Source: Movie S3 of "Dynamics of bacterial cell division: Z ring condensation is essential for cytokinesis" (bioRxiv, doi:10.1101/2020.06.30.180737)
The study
The authors image proteins of the division machinery in living Bacillus subtilis to learn which of them behave alike, and how proteins that bind FtsZ (a tubulin homolog that forms the "Z ring" at the division site) affect FtsZ and division.

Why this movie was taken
It is part of the basic description of single-molecule behaviour, here for the late-arriving membrane proteins. Five labelled panels, each a different strain: DivIB, DivIC, FtsL (top), FtsW, Pbp2B (bottom); the sixth panel is empty except for the scale bar (5 µm). FtsW and Pbp2B are cell wall synthesis enzymes. The movie opens with a still of the Z rings (FtsZ-mNeonGreen), which marks division sites. It then switches to TIRF images of the named protein, a HaloTag fusion sparsely labelled with JF549 dye so that single molecules can be seen. Greyscale. Imaged every 1 s for 200 s, every other frame shown (2 s per frame), played at 30 frames per second; no printed clock.

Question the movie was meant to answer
How do single molecules of each protein behave over time at the division sites?

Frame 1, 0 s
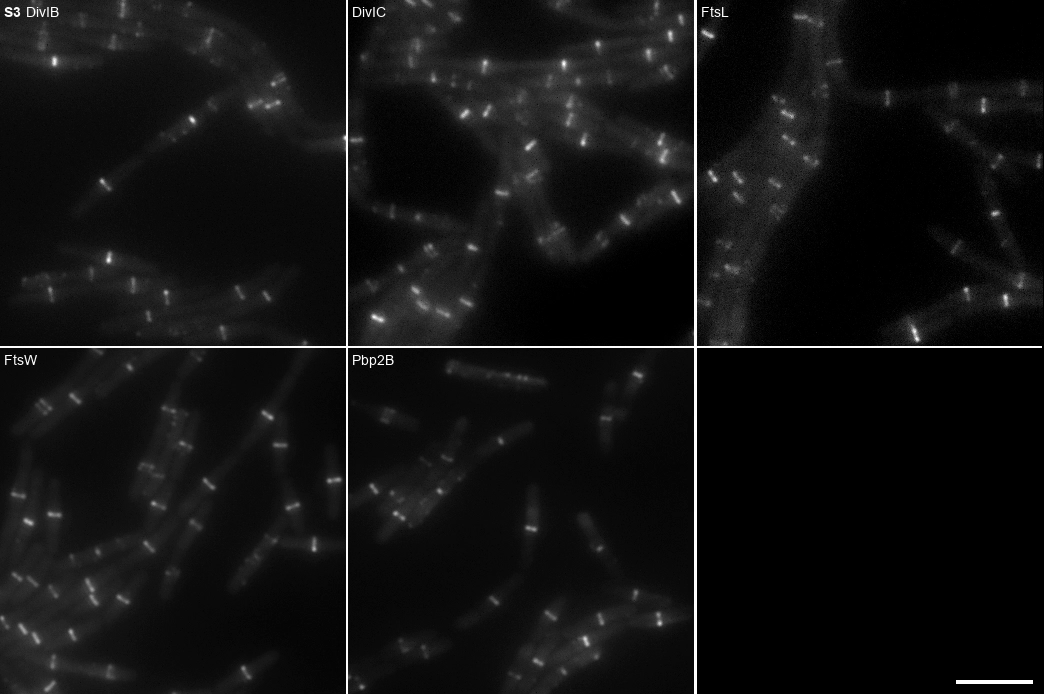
These *Bacillus subtilis* cells, many in chains and packed clusters, are dividing, and FtsZ has already chosen where. FtsZ polymerises with GTP into short filaments under the membrane, which condense into a midcell Z ring; in earlier work these filaments treadmill, growing at one end and shrinking at the other. The late proteins arrive afterwards: DivIB, DivIC and FtsL, single-pass membrane proteins thought to form a regulatory complex, and the synthesis pair, FtsW, which polymerises glycan strands, and Pbp2B, a transpeptidase that crosslinks them. Together they build the septum inward.

This opening still shows only FtsZ-mNeonGreen, so it maps division sites and says nothing yet about the named proteins. In all five strains FtsZ forms narrow bands across the cells, roughly one cell width (just under 1 µm) long, over a dim haze that is probably unassembled FtsZ. Some bands are compact and bright, others faint, broad or split into spots, probably reflecting different stages of assembly or constriction, or differences in focus. One Pbp2B-strain cell instead carries FtsZ spots along much of its length.

The single-molecule images will test whether each protein stays fixed at these sites, diffuses or moves directionally, and whether all five behave alike.

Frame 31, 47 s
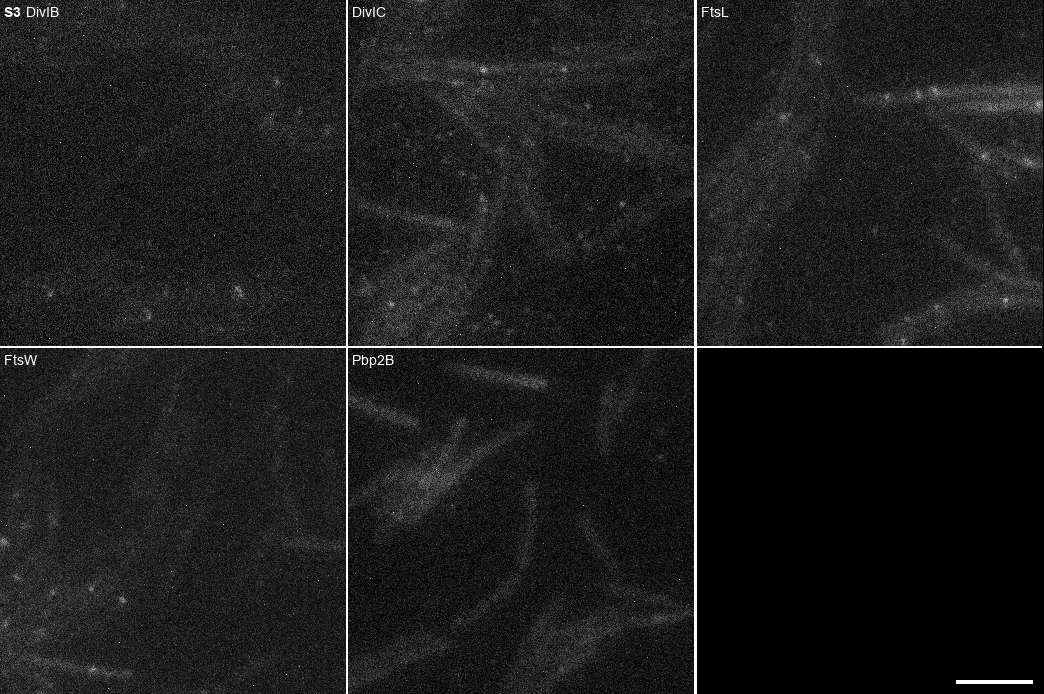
The late proteins now come into view as sparse single molecules, and many sit where FtsZ had marked a division site. The FtsZ map before this was one held still, so it carries no dynamics and no elapsed time; from here the frames advance 2 s each, and true intervals are about 1.3 times those in the labels.

The clearest DivIB spots fall on former Z-ring positions, as do several FtsW spots in the packed cells and the brightest DivIC pair. FtsL is mixed, with some molecules on rings and others elsewhere along the cells. This fits recruitment into the division complex, probably with some molecules still in the surrounding membrane. Not every ring shows a spot, as expected when only a few molecules carry dye. DivIC spots also lie outside cells, probably dye stuck to the glass.

Pbp2B shows few distinct spots and a glow along whole cells, possibly fast-diffusing molecules blurred within each exposure, or autofluorescence. That glow does not show that Pbp2B is absent from division sites. One moment shows location only, so whether bound molecules move along the ring is still open.

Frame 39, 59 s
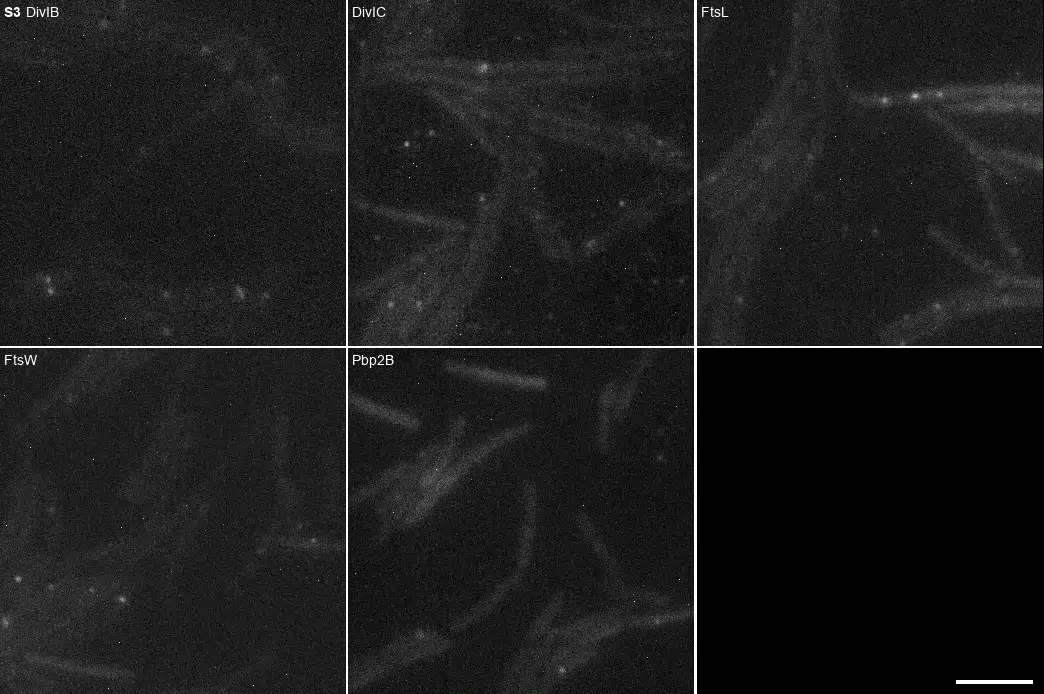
The late proteins stay in the division complex over these 16 s of imaging, and some of them already travel along the ring. An FtsL molecule on the leftmost ring of the bright chain moves about 0.25 µm across the cell, and one DivIB molecule in the lower cells moves about 0.2 µm along its FtsZ band, each in one direction. That is roughly 13-15 nm/s. Molecules free in the membrane would scatter within a second or so, so these are bound and being carried, probably around the division site.

Others are held. The brightest FtsW spot shifts by hardly more than its position can be measured, and the clearest DivIB signal, two neighbouring molecules on one ring, also stays. The movers go at about half the 27 nm/s reported for treadmilling FtsZ in this species (PMC8079713).

Other FtsL, FtsW and DivIC molecules vanish, through unbinding, bleaching or travelling around the cell out of the TIRF field. Pbp2B now shows a few distinct spots in cells, so some of it is slow enough to image. DivIC spots off the cells also persist, so persistence alone does not prove septal binding.

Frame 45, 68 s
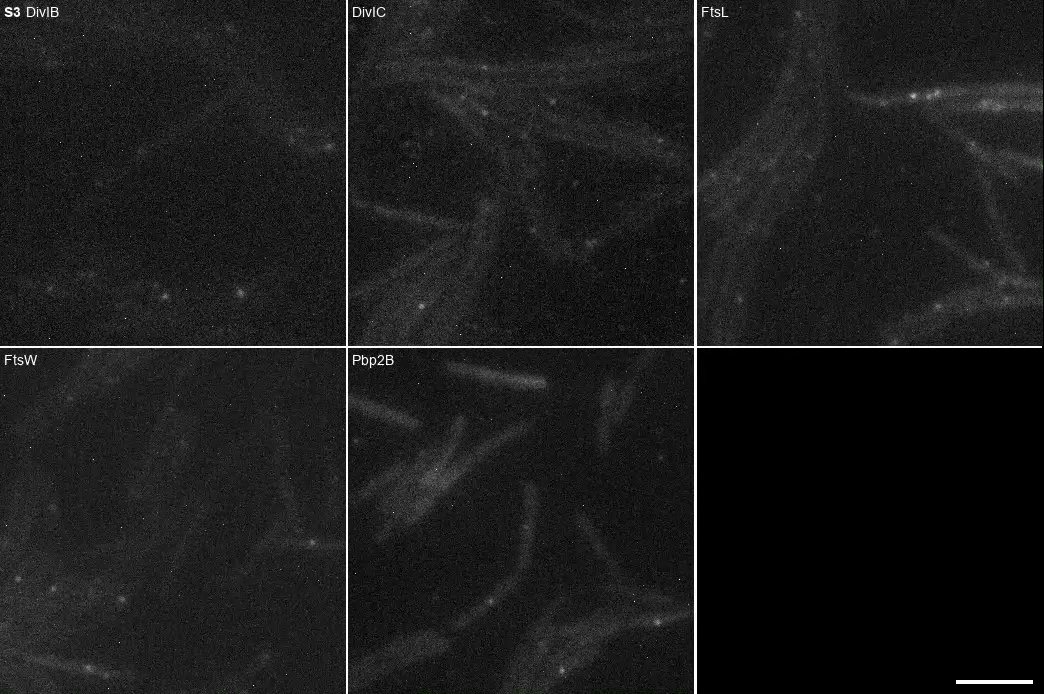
Part of each late protein's population holds its place while other molecules run along the division site. In these 12 s of imaging a DivIB and a DivIC molecule in the lower cells each move about 0.2 µm along their FtsZ bands, and a second DivIB moves nearly as far. The FtsL molecule on the chain continues across its cell in the same direction as before. The Pbp2B molecule that appears partway through is also a mover: it covers about 0.15 µm along its ring in 10 s. These runs, near 15 nm/s, follow the ring rather than the cell's length, as expected if a synthesis complex tracks around the growing septum.

Three FtsW molecules stay within about 0.05 µm over the same time, and two Pbp2B molecules shift less than 0.1 µm. Bound and moving states therefore coexist.

Losses are abrupt. One bright DivIC spot in the packed cells goes within a few seconds, as expected for a single dye. Unbinding could cause this, but a long-lived DivIC spot off the cells also vanishes, so bleaching probably contributes. New DivIB, DivIC and FtsW spots appear, perhaps by binding or by returning to the TIRF field.

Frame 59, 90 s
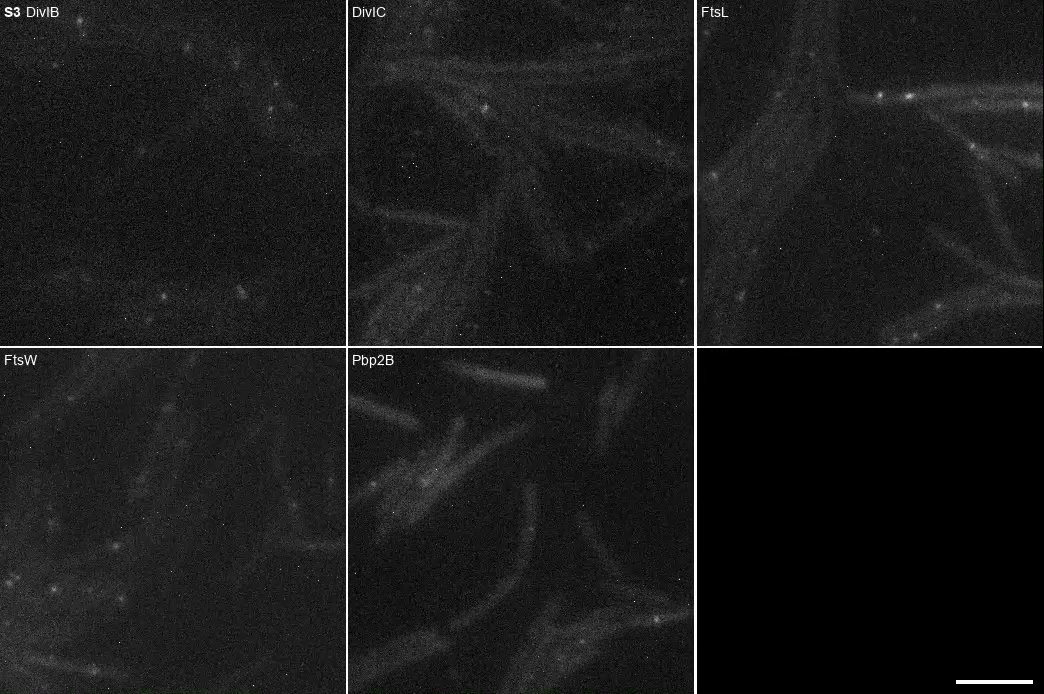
The division sites now show directed movement plainly. Over these 28 s, three DivIC molecules on different rings each travel 0.3-0.35 µm along their FtsZ bands at 12-14 nm/s, and a fourth covers 0.3 µm before disappearing by 85 s. A Pbp2B molecule in a thin separate chain moves 0.35 µm along its ring at about the same speed. That matches the 13 nm/s found for Pbp2B driven by septal wall synthesis (PMC10994842) and is about half the reported FtsZ treadmilling speed, so enzyme-driven motion is probable, though nothing here tests the motor.

Two FtsW molecules stay within about 0.1 µm and are held. One of them loses about half its brightness at 77 s and stays in place, as if two labelled molecules sat there and one dye was lost.

On the FtsL chain, two neighbouring sites shift together along the chain toward its tip, at about 8 nm/s and constant spacing. That looks like the cell growing or sliding, since travel around a ring would run across the cell.

Other molecules leave by unbinding, bleaching or moving out of view. DivIB gains several in the upper cells, so the membrane pool, or the unseen side of the ring, probably supplies these sites.

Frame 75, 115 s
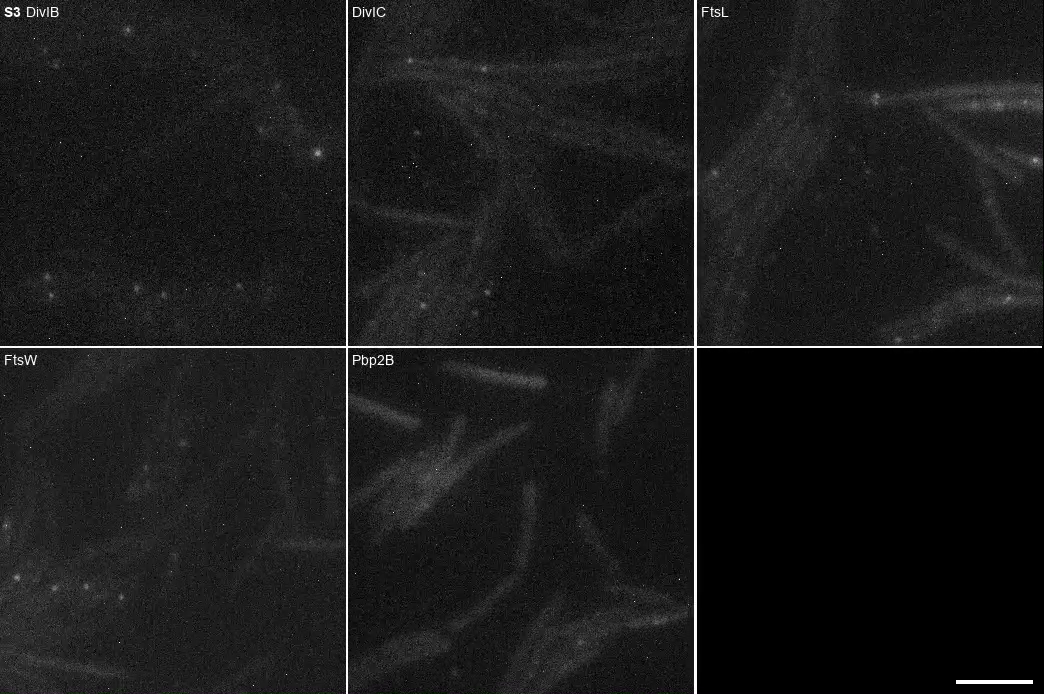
The late proteins run along the ring, turn back and stop. Over these 32 s, an FtsW molecule moves about 0.3 µm along its band at roughly 13 nm/s and begins to slow. A new DivIC molecule in an upper cell covers nearly 0.4 µm in one direction. Another DivIC that had been moving one way reverses and retraces about 0.3 µm, and an FtsL molecule in the lowest chain does likewise. Reversal at the same site fits a molecule that switches direction or track around the septum, better than drift of the cell, which would carry neighbours along.

Three other FtsW molecules stay within about 0.1 µm. A bright DivIB spot that appears by 99 s also stays put, but no FtsZ band had marked that place, so what holds it is unclear.

On the bright FtsL chain two motions add up. Its two sites both slide toward the tip, about 0.3 µm, while the left molecule also travels nearly 0.5 µm across the cell. A second molecule then appears at the opposite edge of the same ring, so the site looks double. Sliding or growth of the chain carries the rings, and movement around the ring is separate.

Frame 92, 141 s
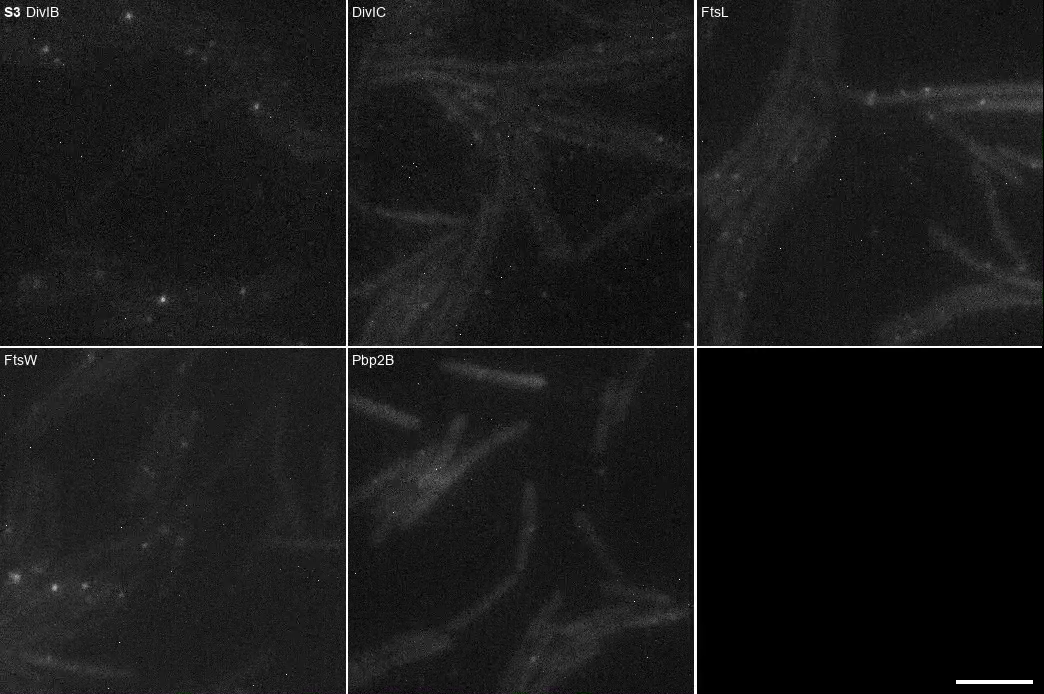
The division sites hold some FtsW while other late proteins run past similar distances of ring. Four neighbouring FtsW molecules stay within about 0.15 µm for 34 s; the 13 nm/s typical of runs would have carried them over 0.4 µm. One of these four had been moving before, so a molecule can run and then be held.

Meanwhile the lower DivIB molecule turns back at about 120 s and travels steadily along its band, 0.35 µm by 138 s, at close to 20 nm/s. One DivIC molecule finishes a run of almost 0.6 µm and fades near the cell edge, as expected when a molecule rounds the cell and leaves the TIRF-lit strip. Another DivIC and a Pbp2B molecule in the lower group each move 0.2-0.3 µm one way at about 12 nm/s. An FtsL molecule on the chain crosses its cell by 0.3 µm while the whole chain keeps sliding.

Other losses show no travel. An FtsL molecule in the lower chain brightens about twofold from 122 s, perhaps joined by a second, then dims and is gone by 138 s. The bright DivIB newcomer vanishes within one frame at 122 s, through bleaching or unbinding.

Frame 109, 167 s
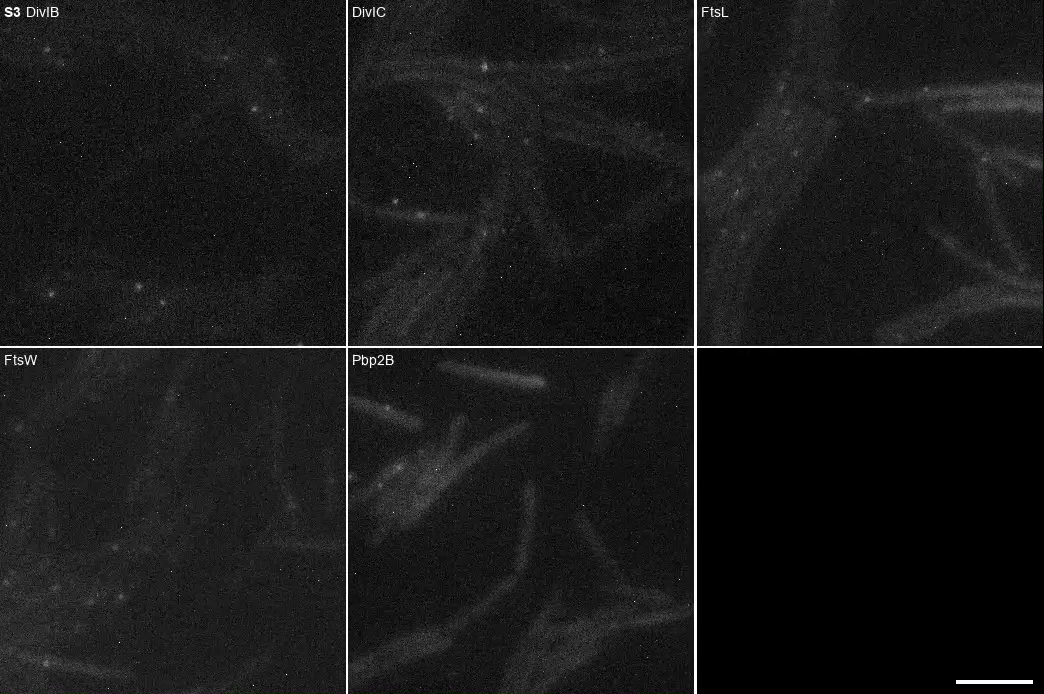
Running and held molecules now appear side by side in most strains. In the lower DivIB cells, a new molecule moves 0.36 µm along its ring in 20 s, then turns back at about 163 s. Its neighbour completes its run and fades at the cell edge by 157 s, and a third sets off from 150 s. One DivIC molecule covers a further 0.25 µm at about 11 nm/s and reaches its turning point at about 166 s. Two FtsW molecules move 0.3-0.35 µm along their rings, while two others nearby stay within about 0.1 µm though dimmer.

Pbp2B shows holding here. One molecule in a short separate cell stays within about 0.1 µm from 150 s, over 20 s of imaging. In other work Pbp2B spends about 38% of its time immobile and most of the rest moving (PMC10994842), so both states are expected.

One bright DivIB spot drops to about half its brightness at 149 s while its slow travel along the ring continues. Loss of one of two molecules moving together would do this. The site dims out and a new molecule appears there at 167 s. DivIC gains several spots, but one lies off the cells, so dye on the glass contributes.

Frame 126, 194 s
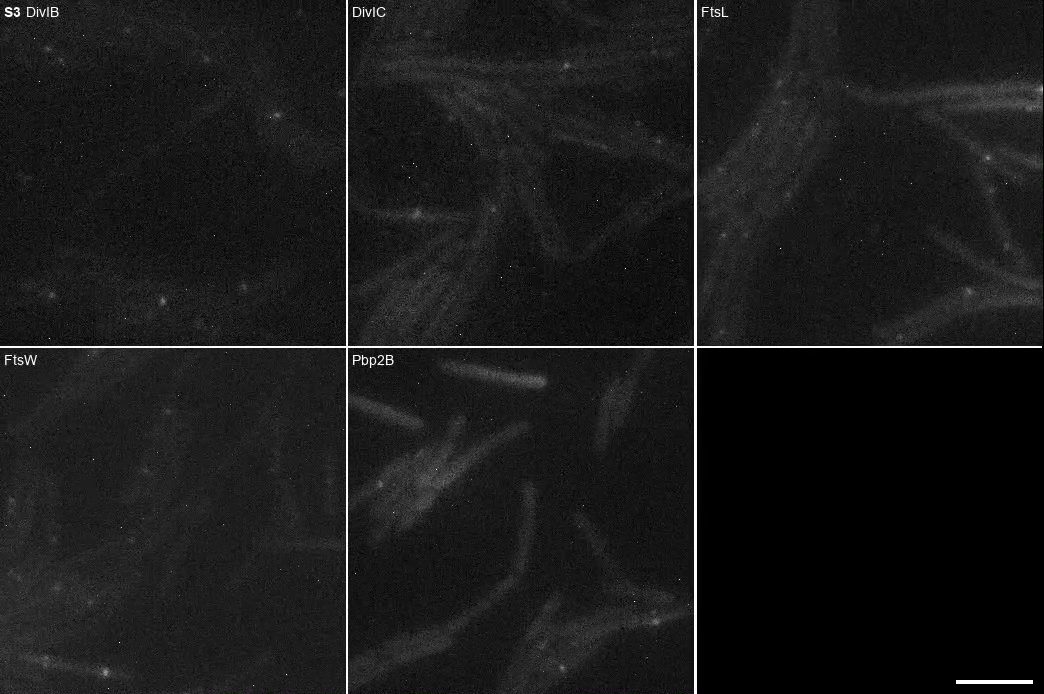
DivIB gives the clearest runs of the interval. One molecule in the lower cells, there from 174 s, moves 0.45 µm along its ring at 17-20 nm/s, and one in the upper cells moves over 0.4 µm at about 16 nm/s, starting before its stationary neighbour vanished at 177 s. Because both were seen together, the second is a different molecule, not a jump. DivIC confirms reversal: the molecule that had reached its turning point retraces about 0.45 µm at about 13 nm/s. An FtsW molecule also turns back, covers 0.2 µm and is lost at about 181 s.

Holding continues alongside. A Pbp2B newcomer in the lower branched group appears within one frame at 171 s and stays within 0.05 µm for about 30 s, when a 13 nm/s run would have taken it 0.4 µm. The Pbp2B molecule in the short separate cell lasts to about 187 s without travelling. One FtsW site, much dimmer, stays occupied.

The late proteins therefore switch between processive movement along the ring and immobility. Nothing here shows whether the stops mean idle enzymes, binding to the wall or waiting for a partner. A persistent DivIC spot off the cells also disappears, so bleaching still limits these lifetimes.

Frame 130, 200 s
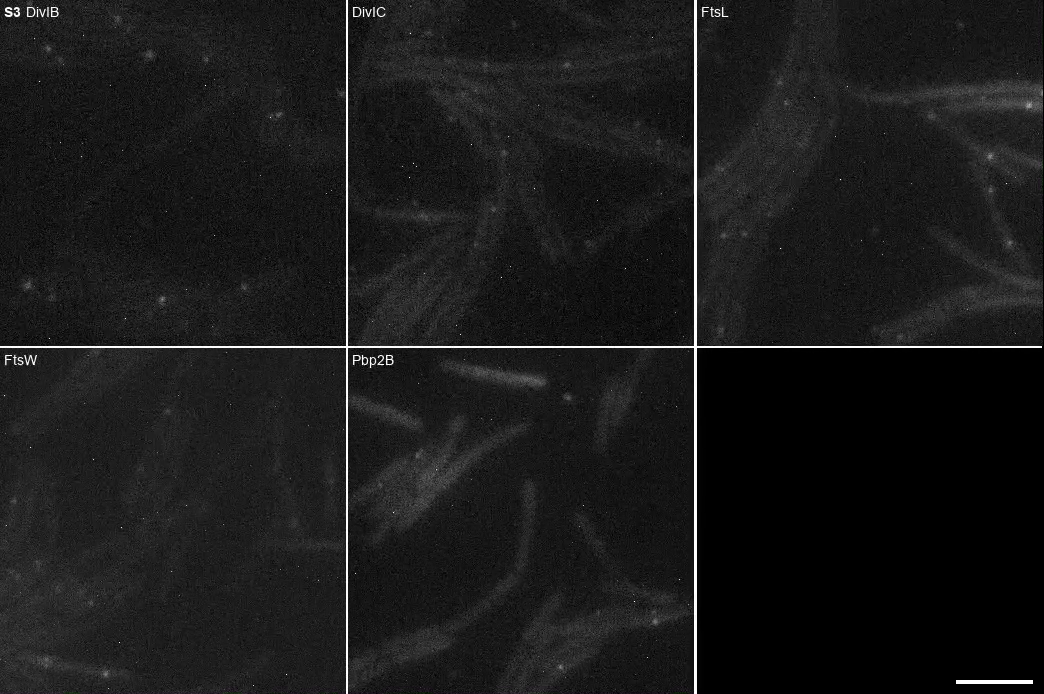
The division sites keep moving and exchanging late proteins to the end. In the last 8 s, one lower DivIB molecule travels a further 0.2 µm along its ring, at about 20 nm/s, continuing the run it began at 174 s. The upper DivIB runner also advances, by about 0.1 µm. These molecules keep one direction for over 30 s, far too orderly for diffusion.

DivIB also gains two spots in the upper cells and a bright one lower down. This last one lies about 1.7 µm from the dimmer lower runner, which is still there, so it is an arrival rather than a jump. FtsL keeps its bright spot on the right-hand branch while another brightens on the chain. DivIC gains a molecule elsewhere. Two Pbp2B spots stay put, but a 13 nm/s run would give only 0.1 µm in this time, so that says little. A Pbp2B spot off the cells is probably dye on the glass.

Molecules held in view are the easiest to follow, whereas a runner crosses the TIRF-lit strip of its cell in about 30-50 s and fades at the edges. Some arrivals and losses are therefore probably molecules coming round the ring rather than binding or leaving.

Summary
*B. subtilis* divides where FtsZ filaments gather into a midcell Z ring. Late membrane proteins then join: DivIB, DivIC and FtsL as probable regulators, FtsW and Pbp2B as the enzymes building septal wall. The opening still maps these sites as FtsZ bands in all five strains. From 47 s, sparse single molecules of the late proteins are shown for about 200 s of imaging at 2 s per frame, many on former ring positions.

Molecules of all five proteins move steadily along the ring, across the cell, for 0.3-0.6 µm at a time and mostly at 10-20 nm/s. Examples are DivIC between 68 and 90 s, Pbp2B between 68 and 90 s, FtsW and FtsL between 90 and 115 s, and DivIB from 174 to 200 s. Some reverse at the same site, and others stop. Held molecules coexist with them: four neighbouring FtsW stay within about 0.15 µm from 115 to 141 s, and a Pbp2B from 171 s stays within about 0.05 µm. Disappearances combine unbinding, dye bleaching and exit from the TIRF-lit strip. Each ring's FtsZ was not followed.

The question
The movie answers this: single late proteins move directionally around the division site, with pauses and reversals, and some are held for tens of seconds. In roughly 20 s stretches of track near rings, directed movement along the ring made up about a quarter, with median speeds of 11-14 nm/s in each strain; about a third were nearly immobile. The FtsZ-binding proteins EzrA, SepF and ZapA, filmed the same way, ran in only 2 of 59 such stretches. The five late proteins therefore behave alike in kind. Differences in their moving fractions are not reliable here, because spot density and glow differ between strains.

The speeds resemble the 13 nm/s of Pbp2B driven by septal wall synthesis (PMC10994842) and are below the 27 nm/s reported for FtsZ treadmilling (PMC8079713). This makes synthesis-driven movement of one shared complex probable, but the movie does not test the motor or show the proteins together.

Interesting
1. Molecules reverse on the same ring. One DivIC molecule runs about 0.45 µm, turns at 166 s and retraces its path, and a DivIB molecule turns at 163 s. A complex with more than one synthase could switch direction when another enzyme takes over. The reversals are fairly certain, their cause is not. Test: label two components of the complex and look for a change at each turn.

2. One FtsW site stays occupied within about 0.25 µm from 47 to 176 s, over 160 s of imaging. Its brightness halves at 77 s without movement, as if two labelled FtsW sat there and one was lost. Another FtsW molecule runs before it stops, so held molecules are probably not a separate kind. Confidence is moderate. Test: block wall synthesis and ask whether runners become held.

3. Two FtsL sites on the bright chain slide together toward its tip at 7-8 nm/s, the left one by about 1.4 µm in all, while FtsL molecules also cross the cell. Growth summed along a long chain, or sliding of the chain, would carry the rings. The movement is fairly certain, its cause is not. Test: image FtsZ and cell outlines simultaneously.

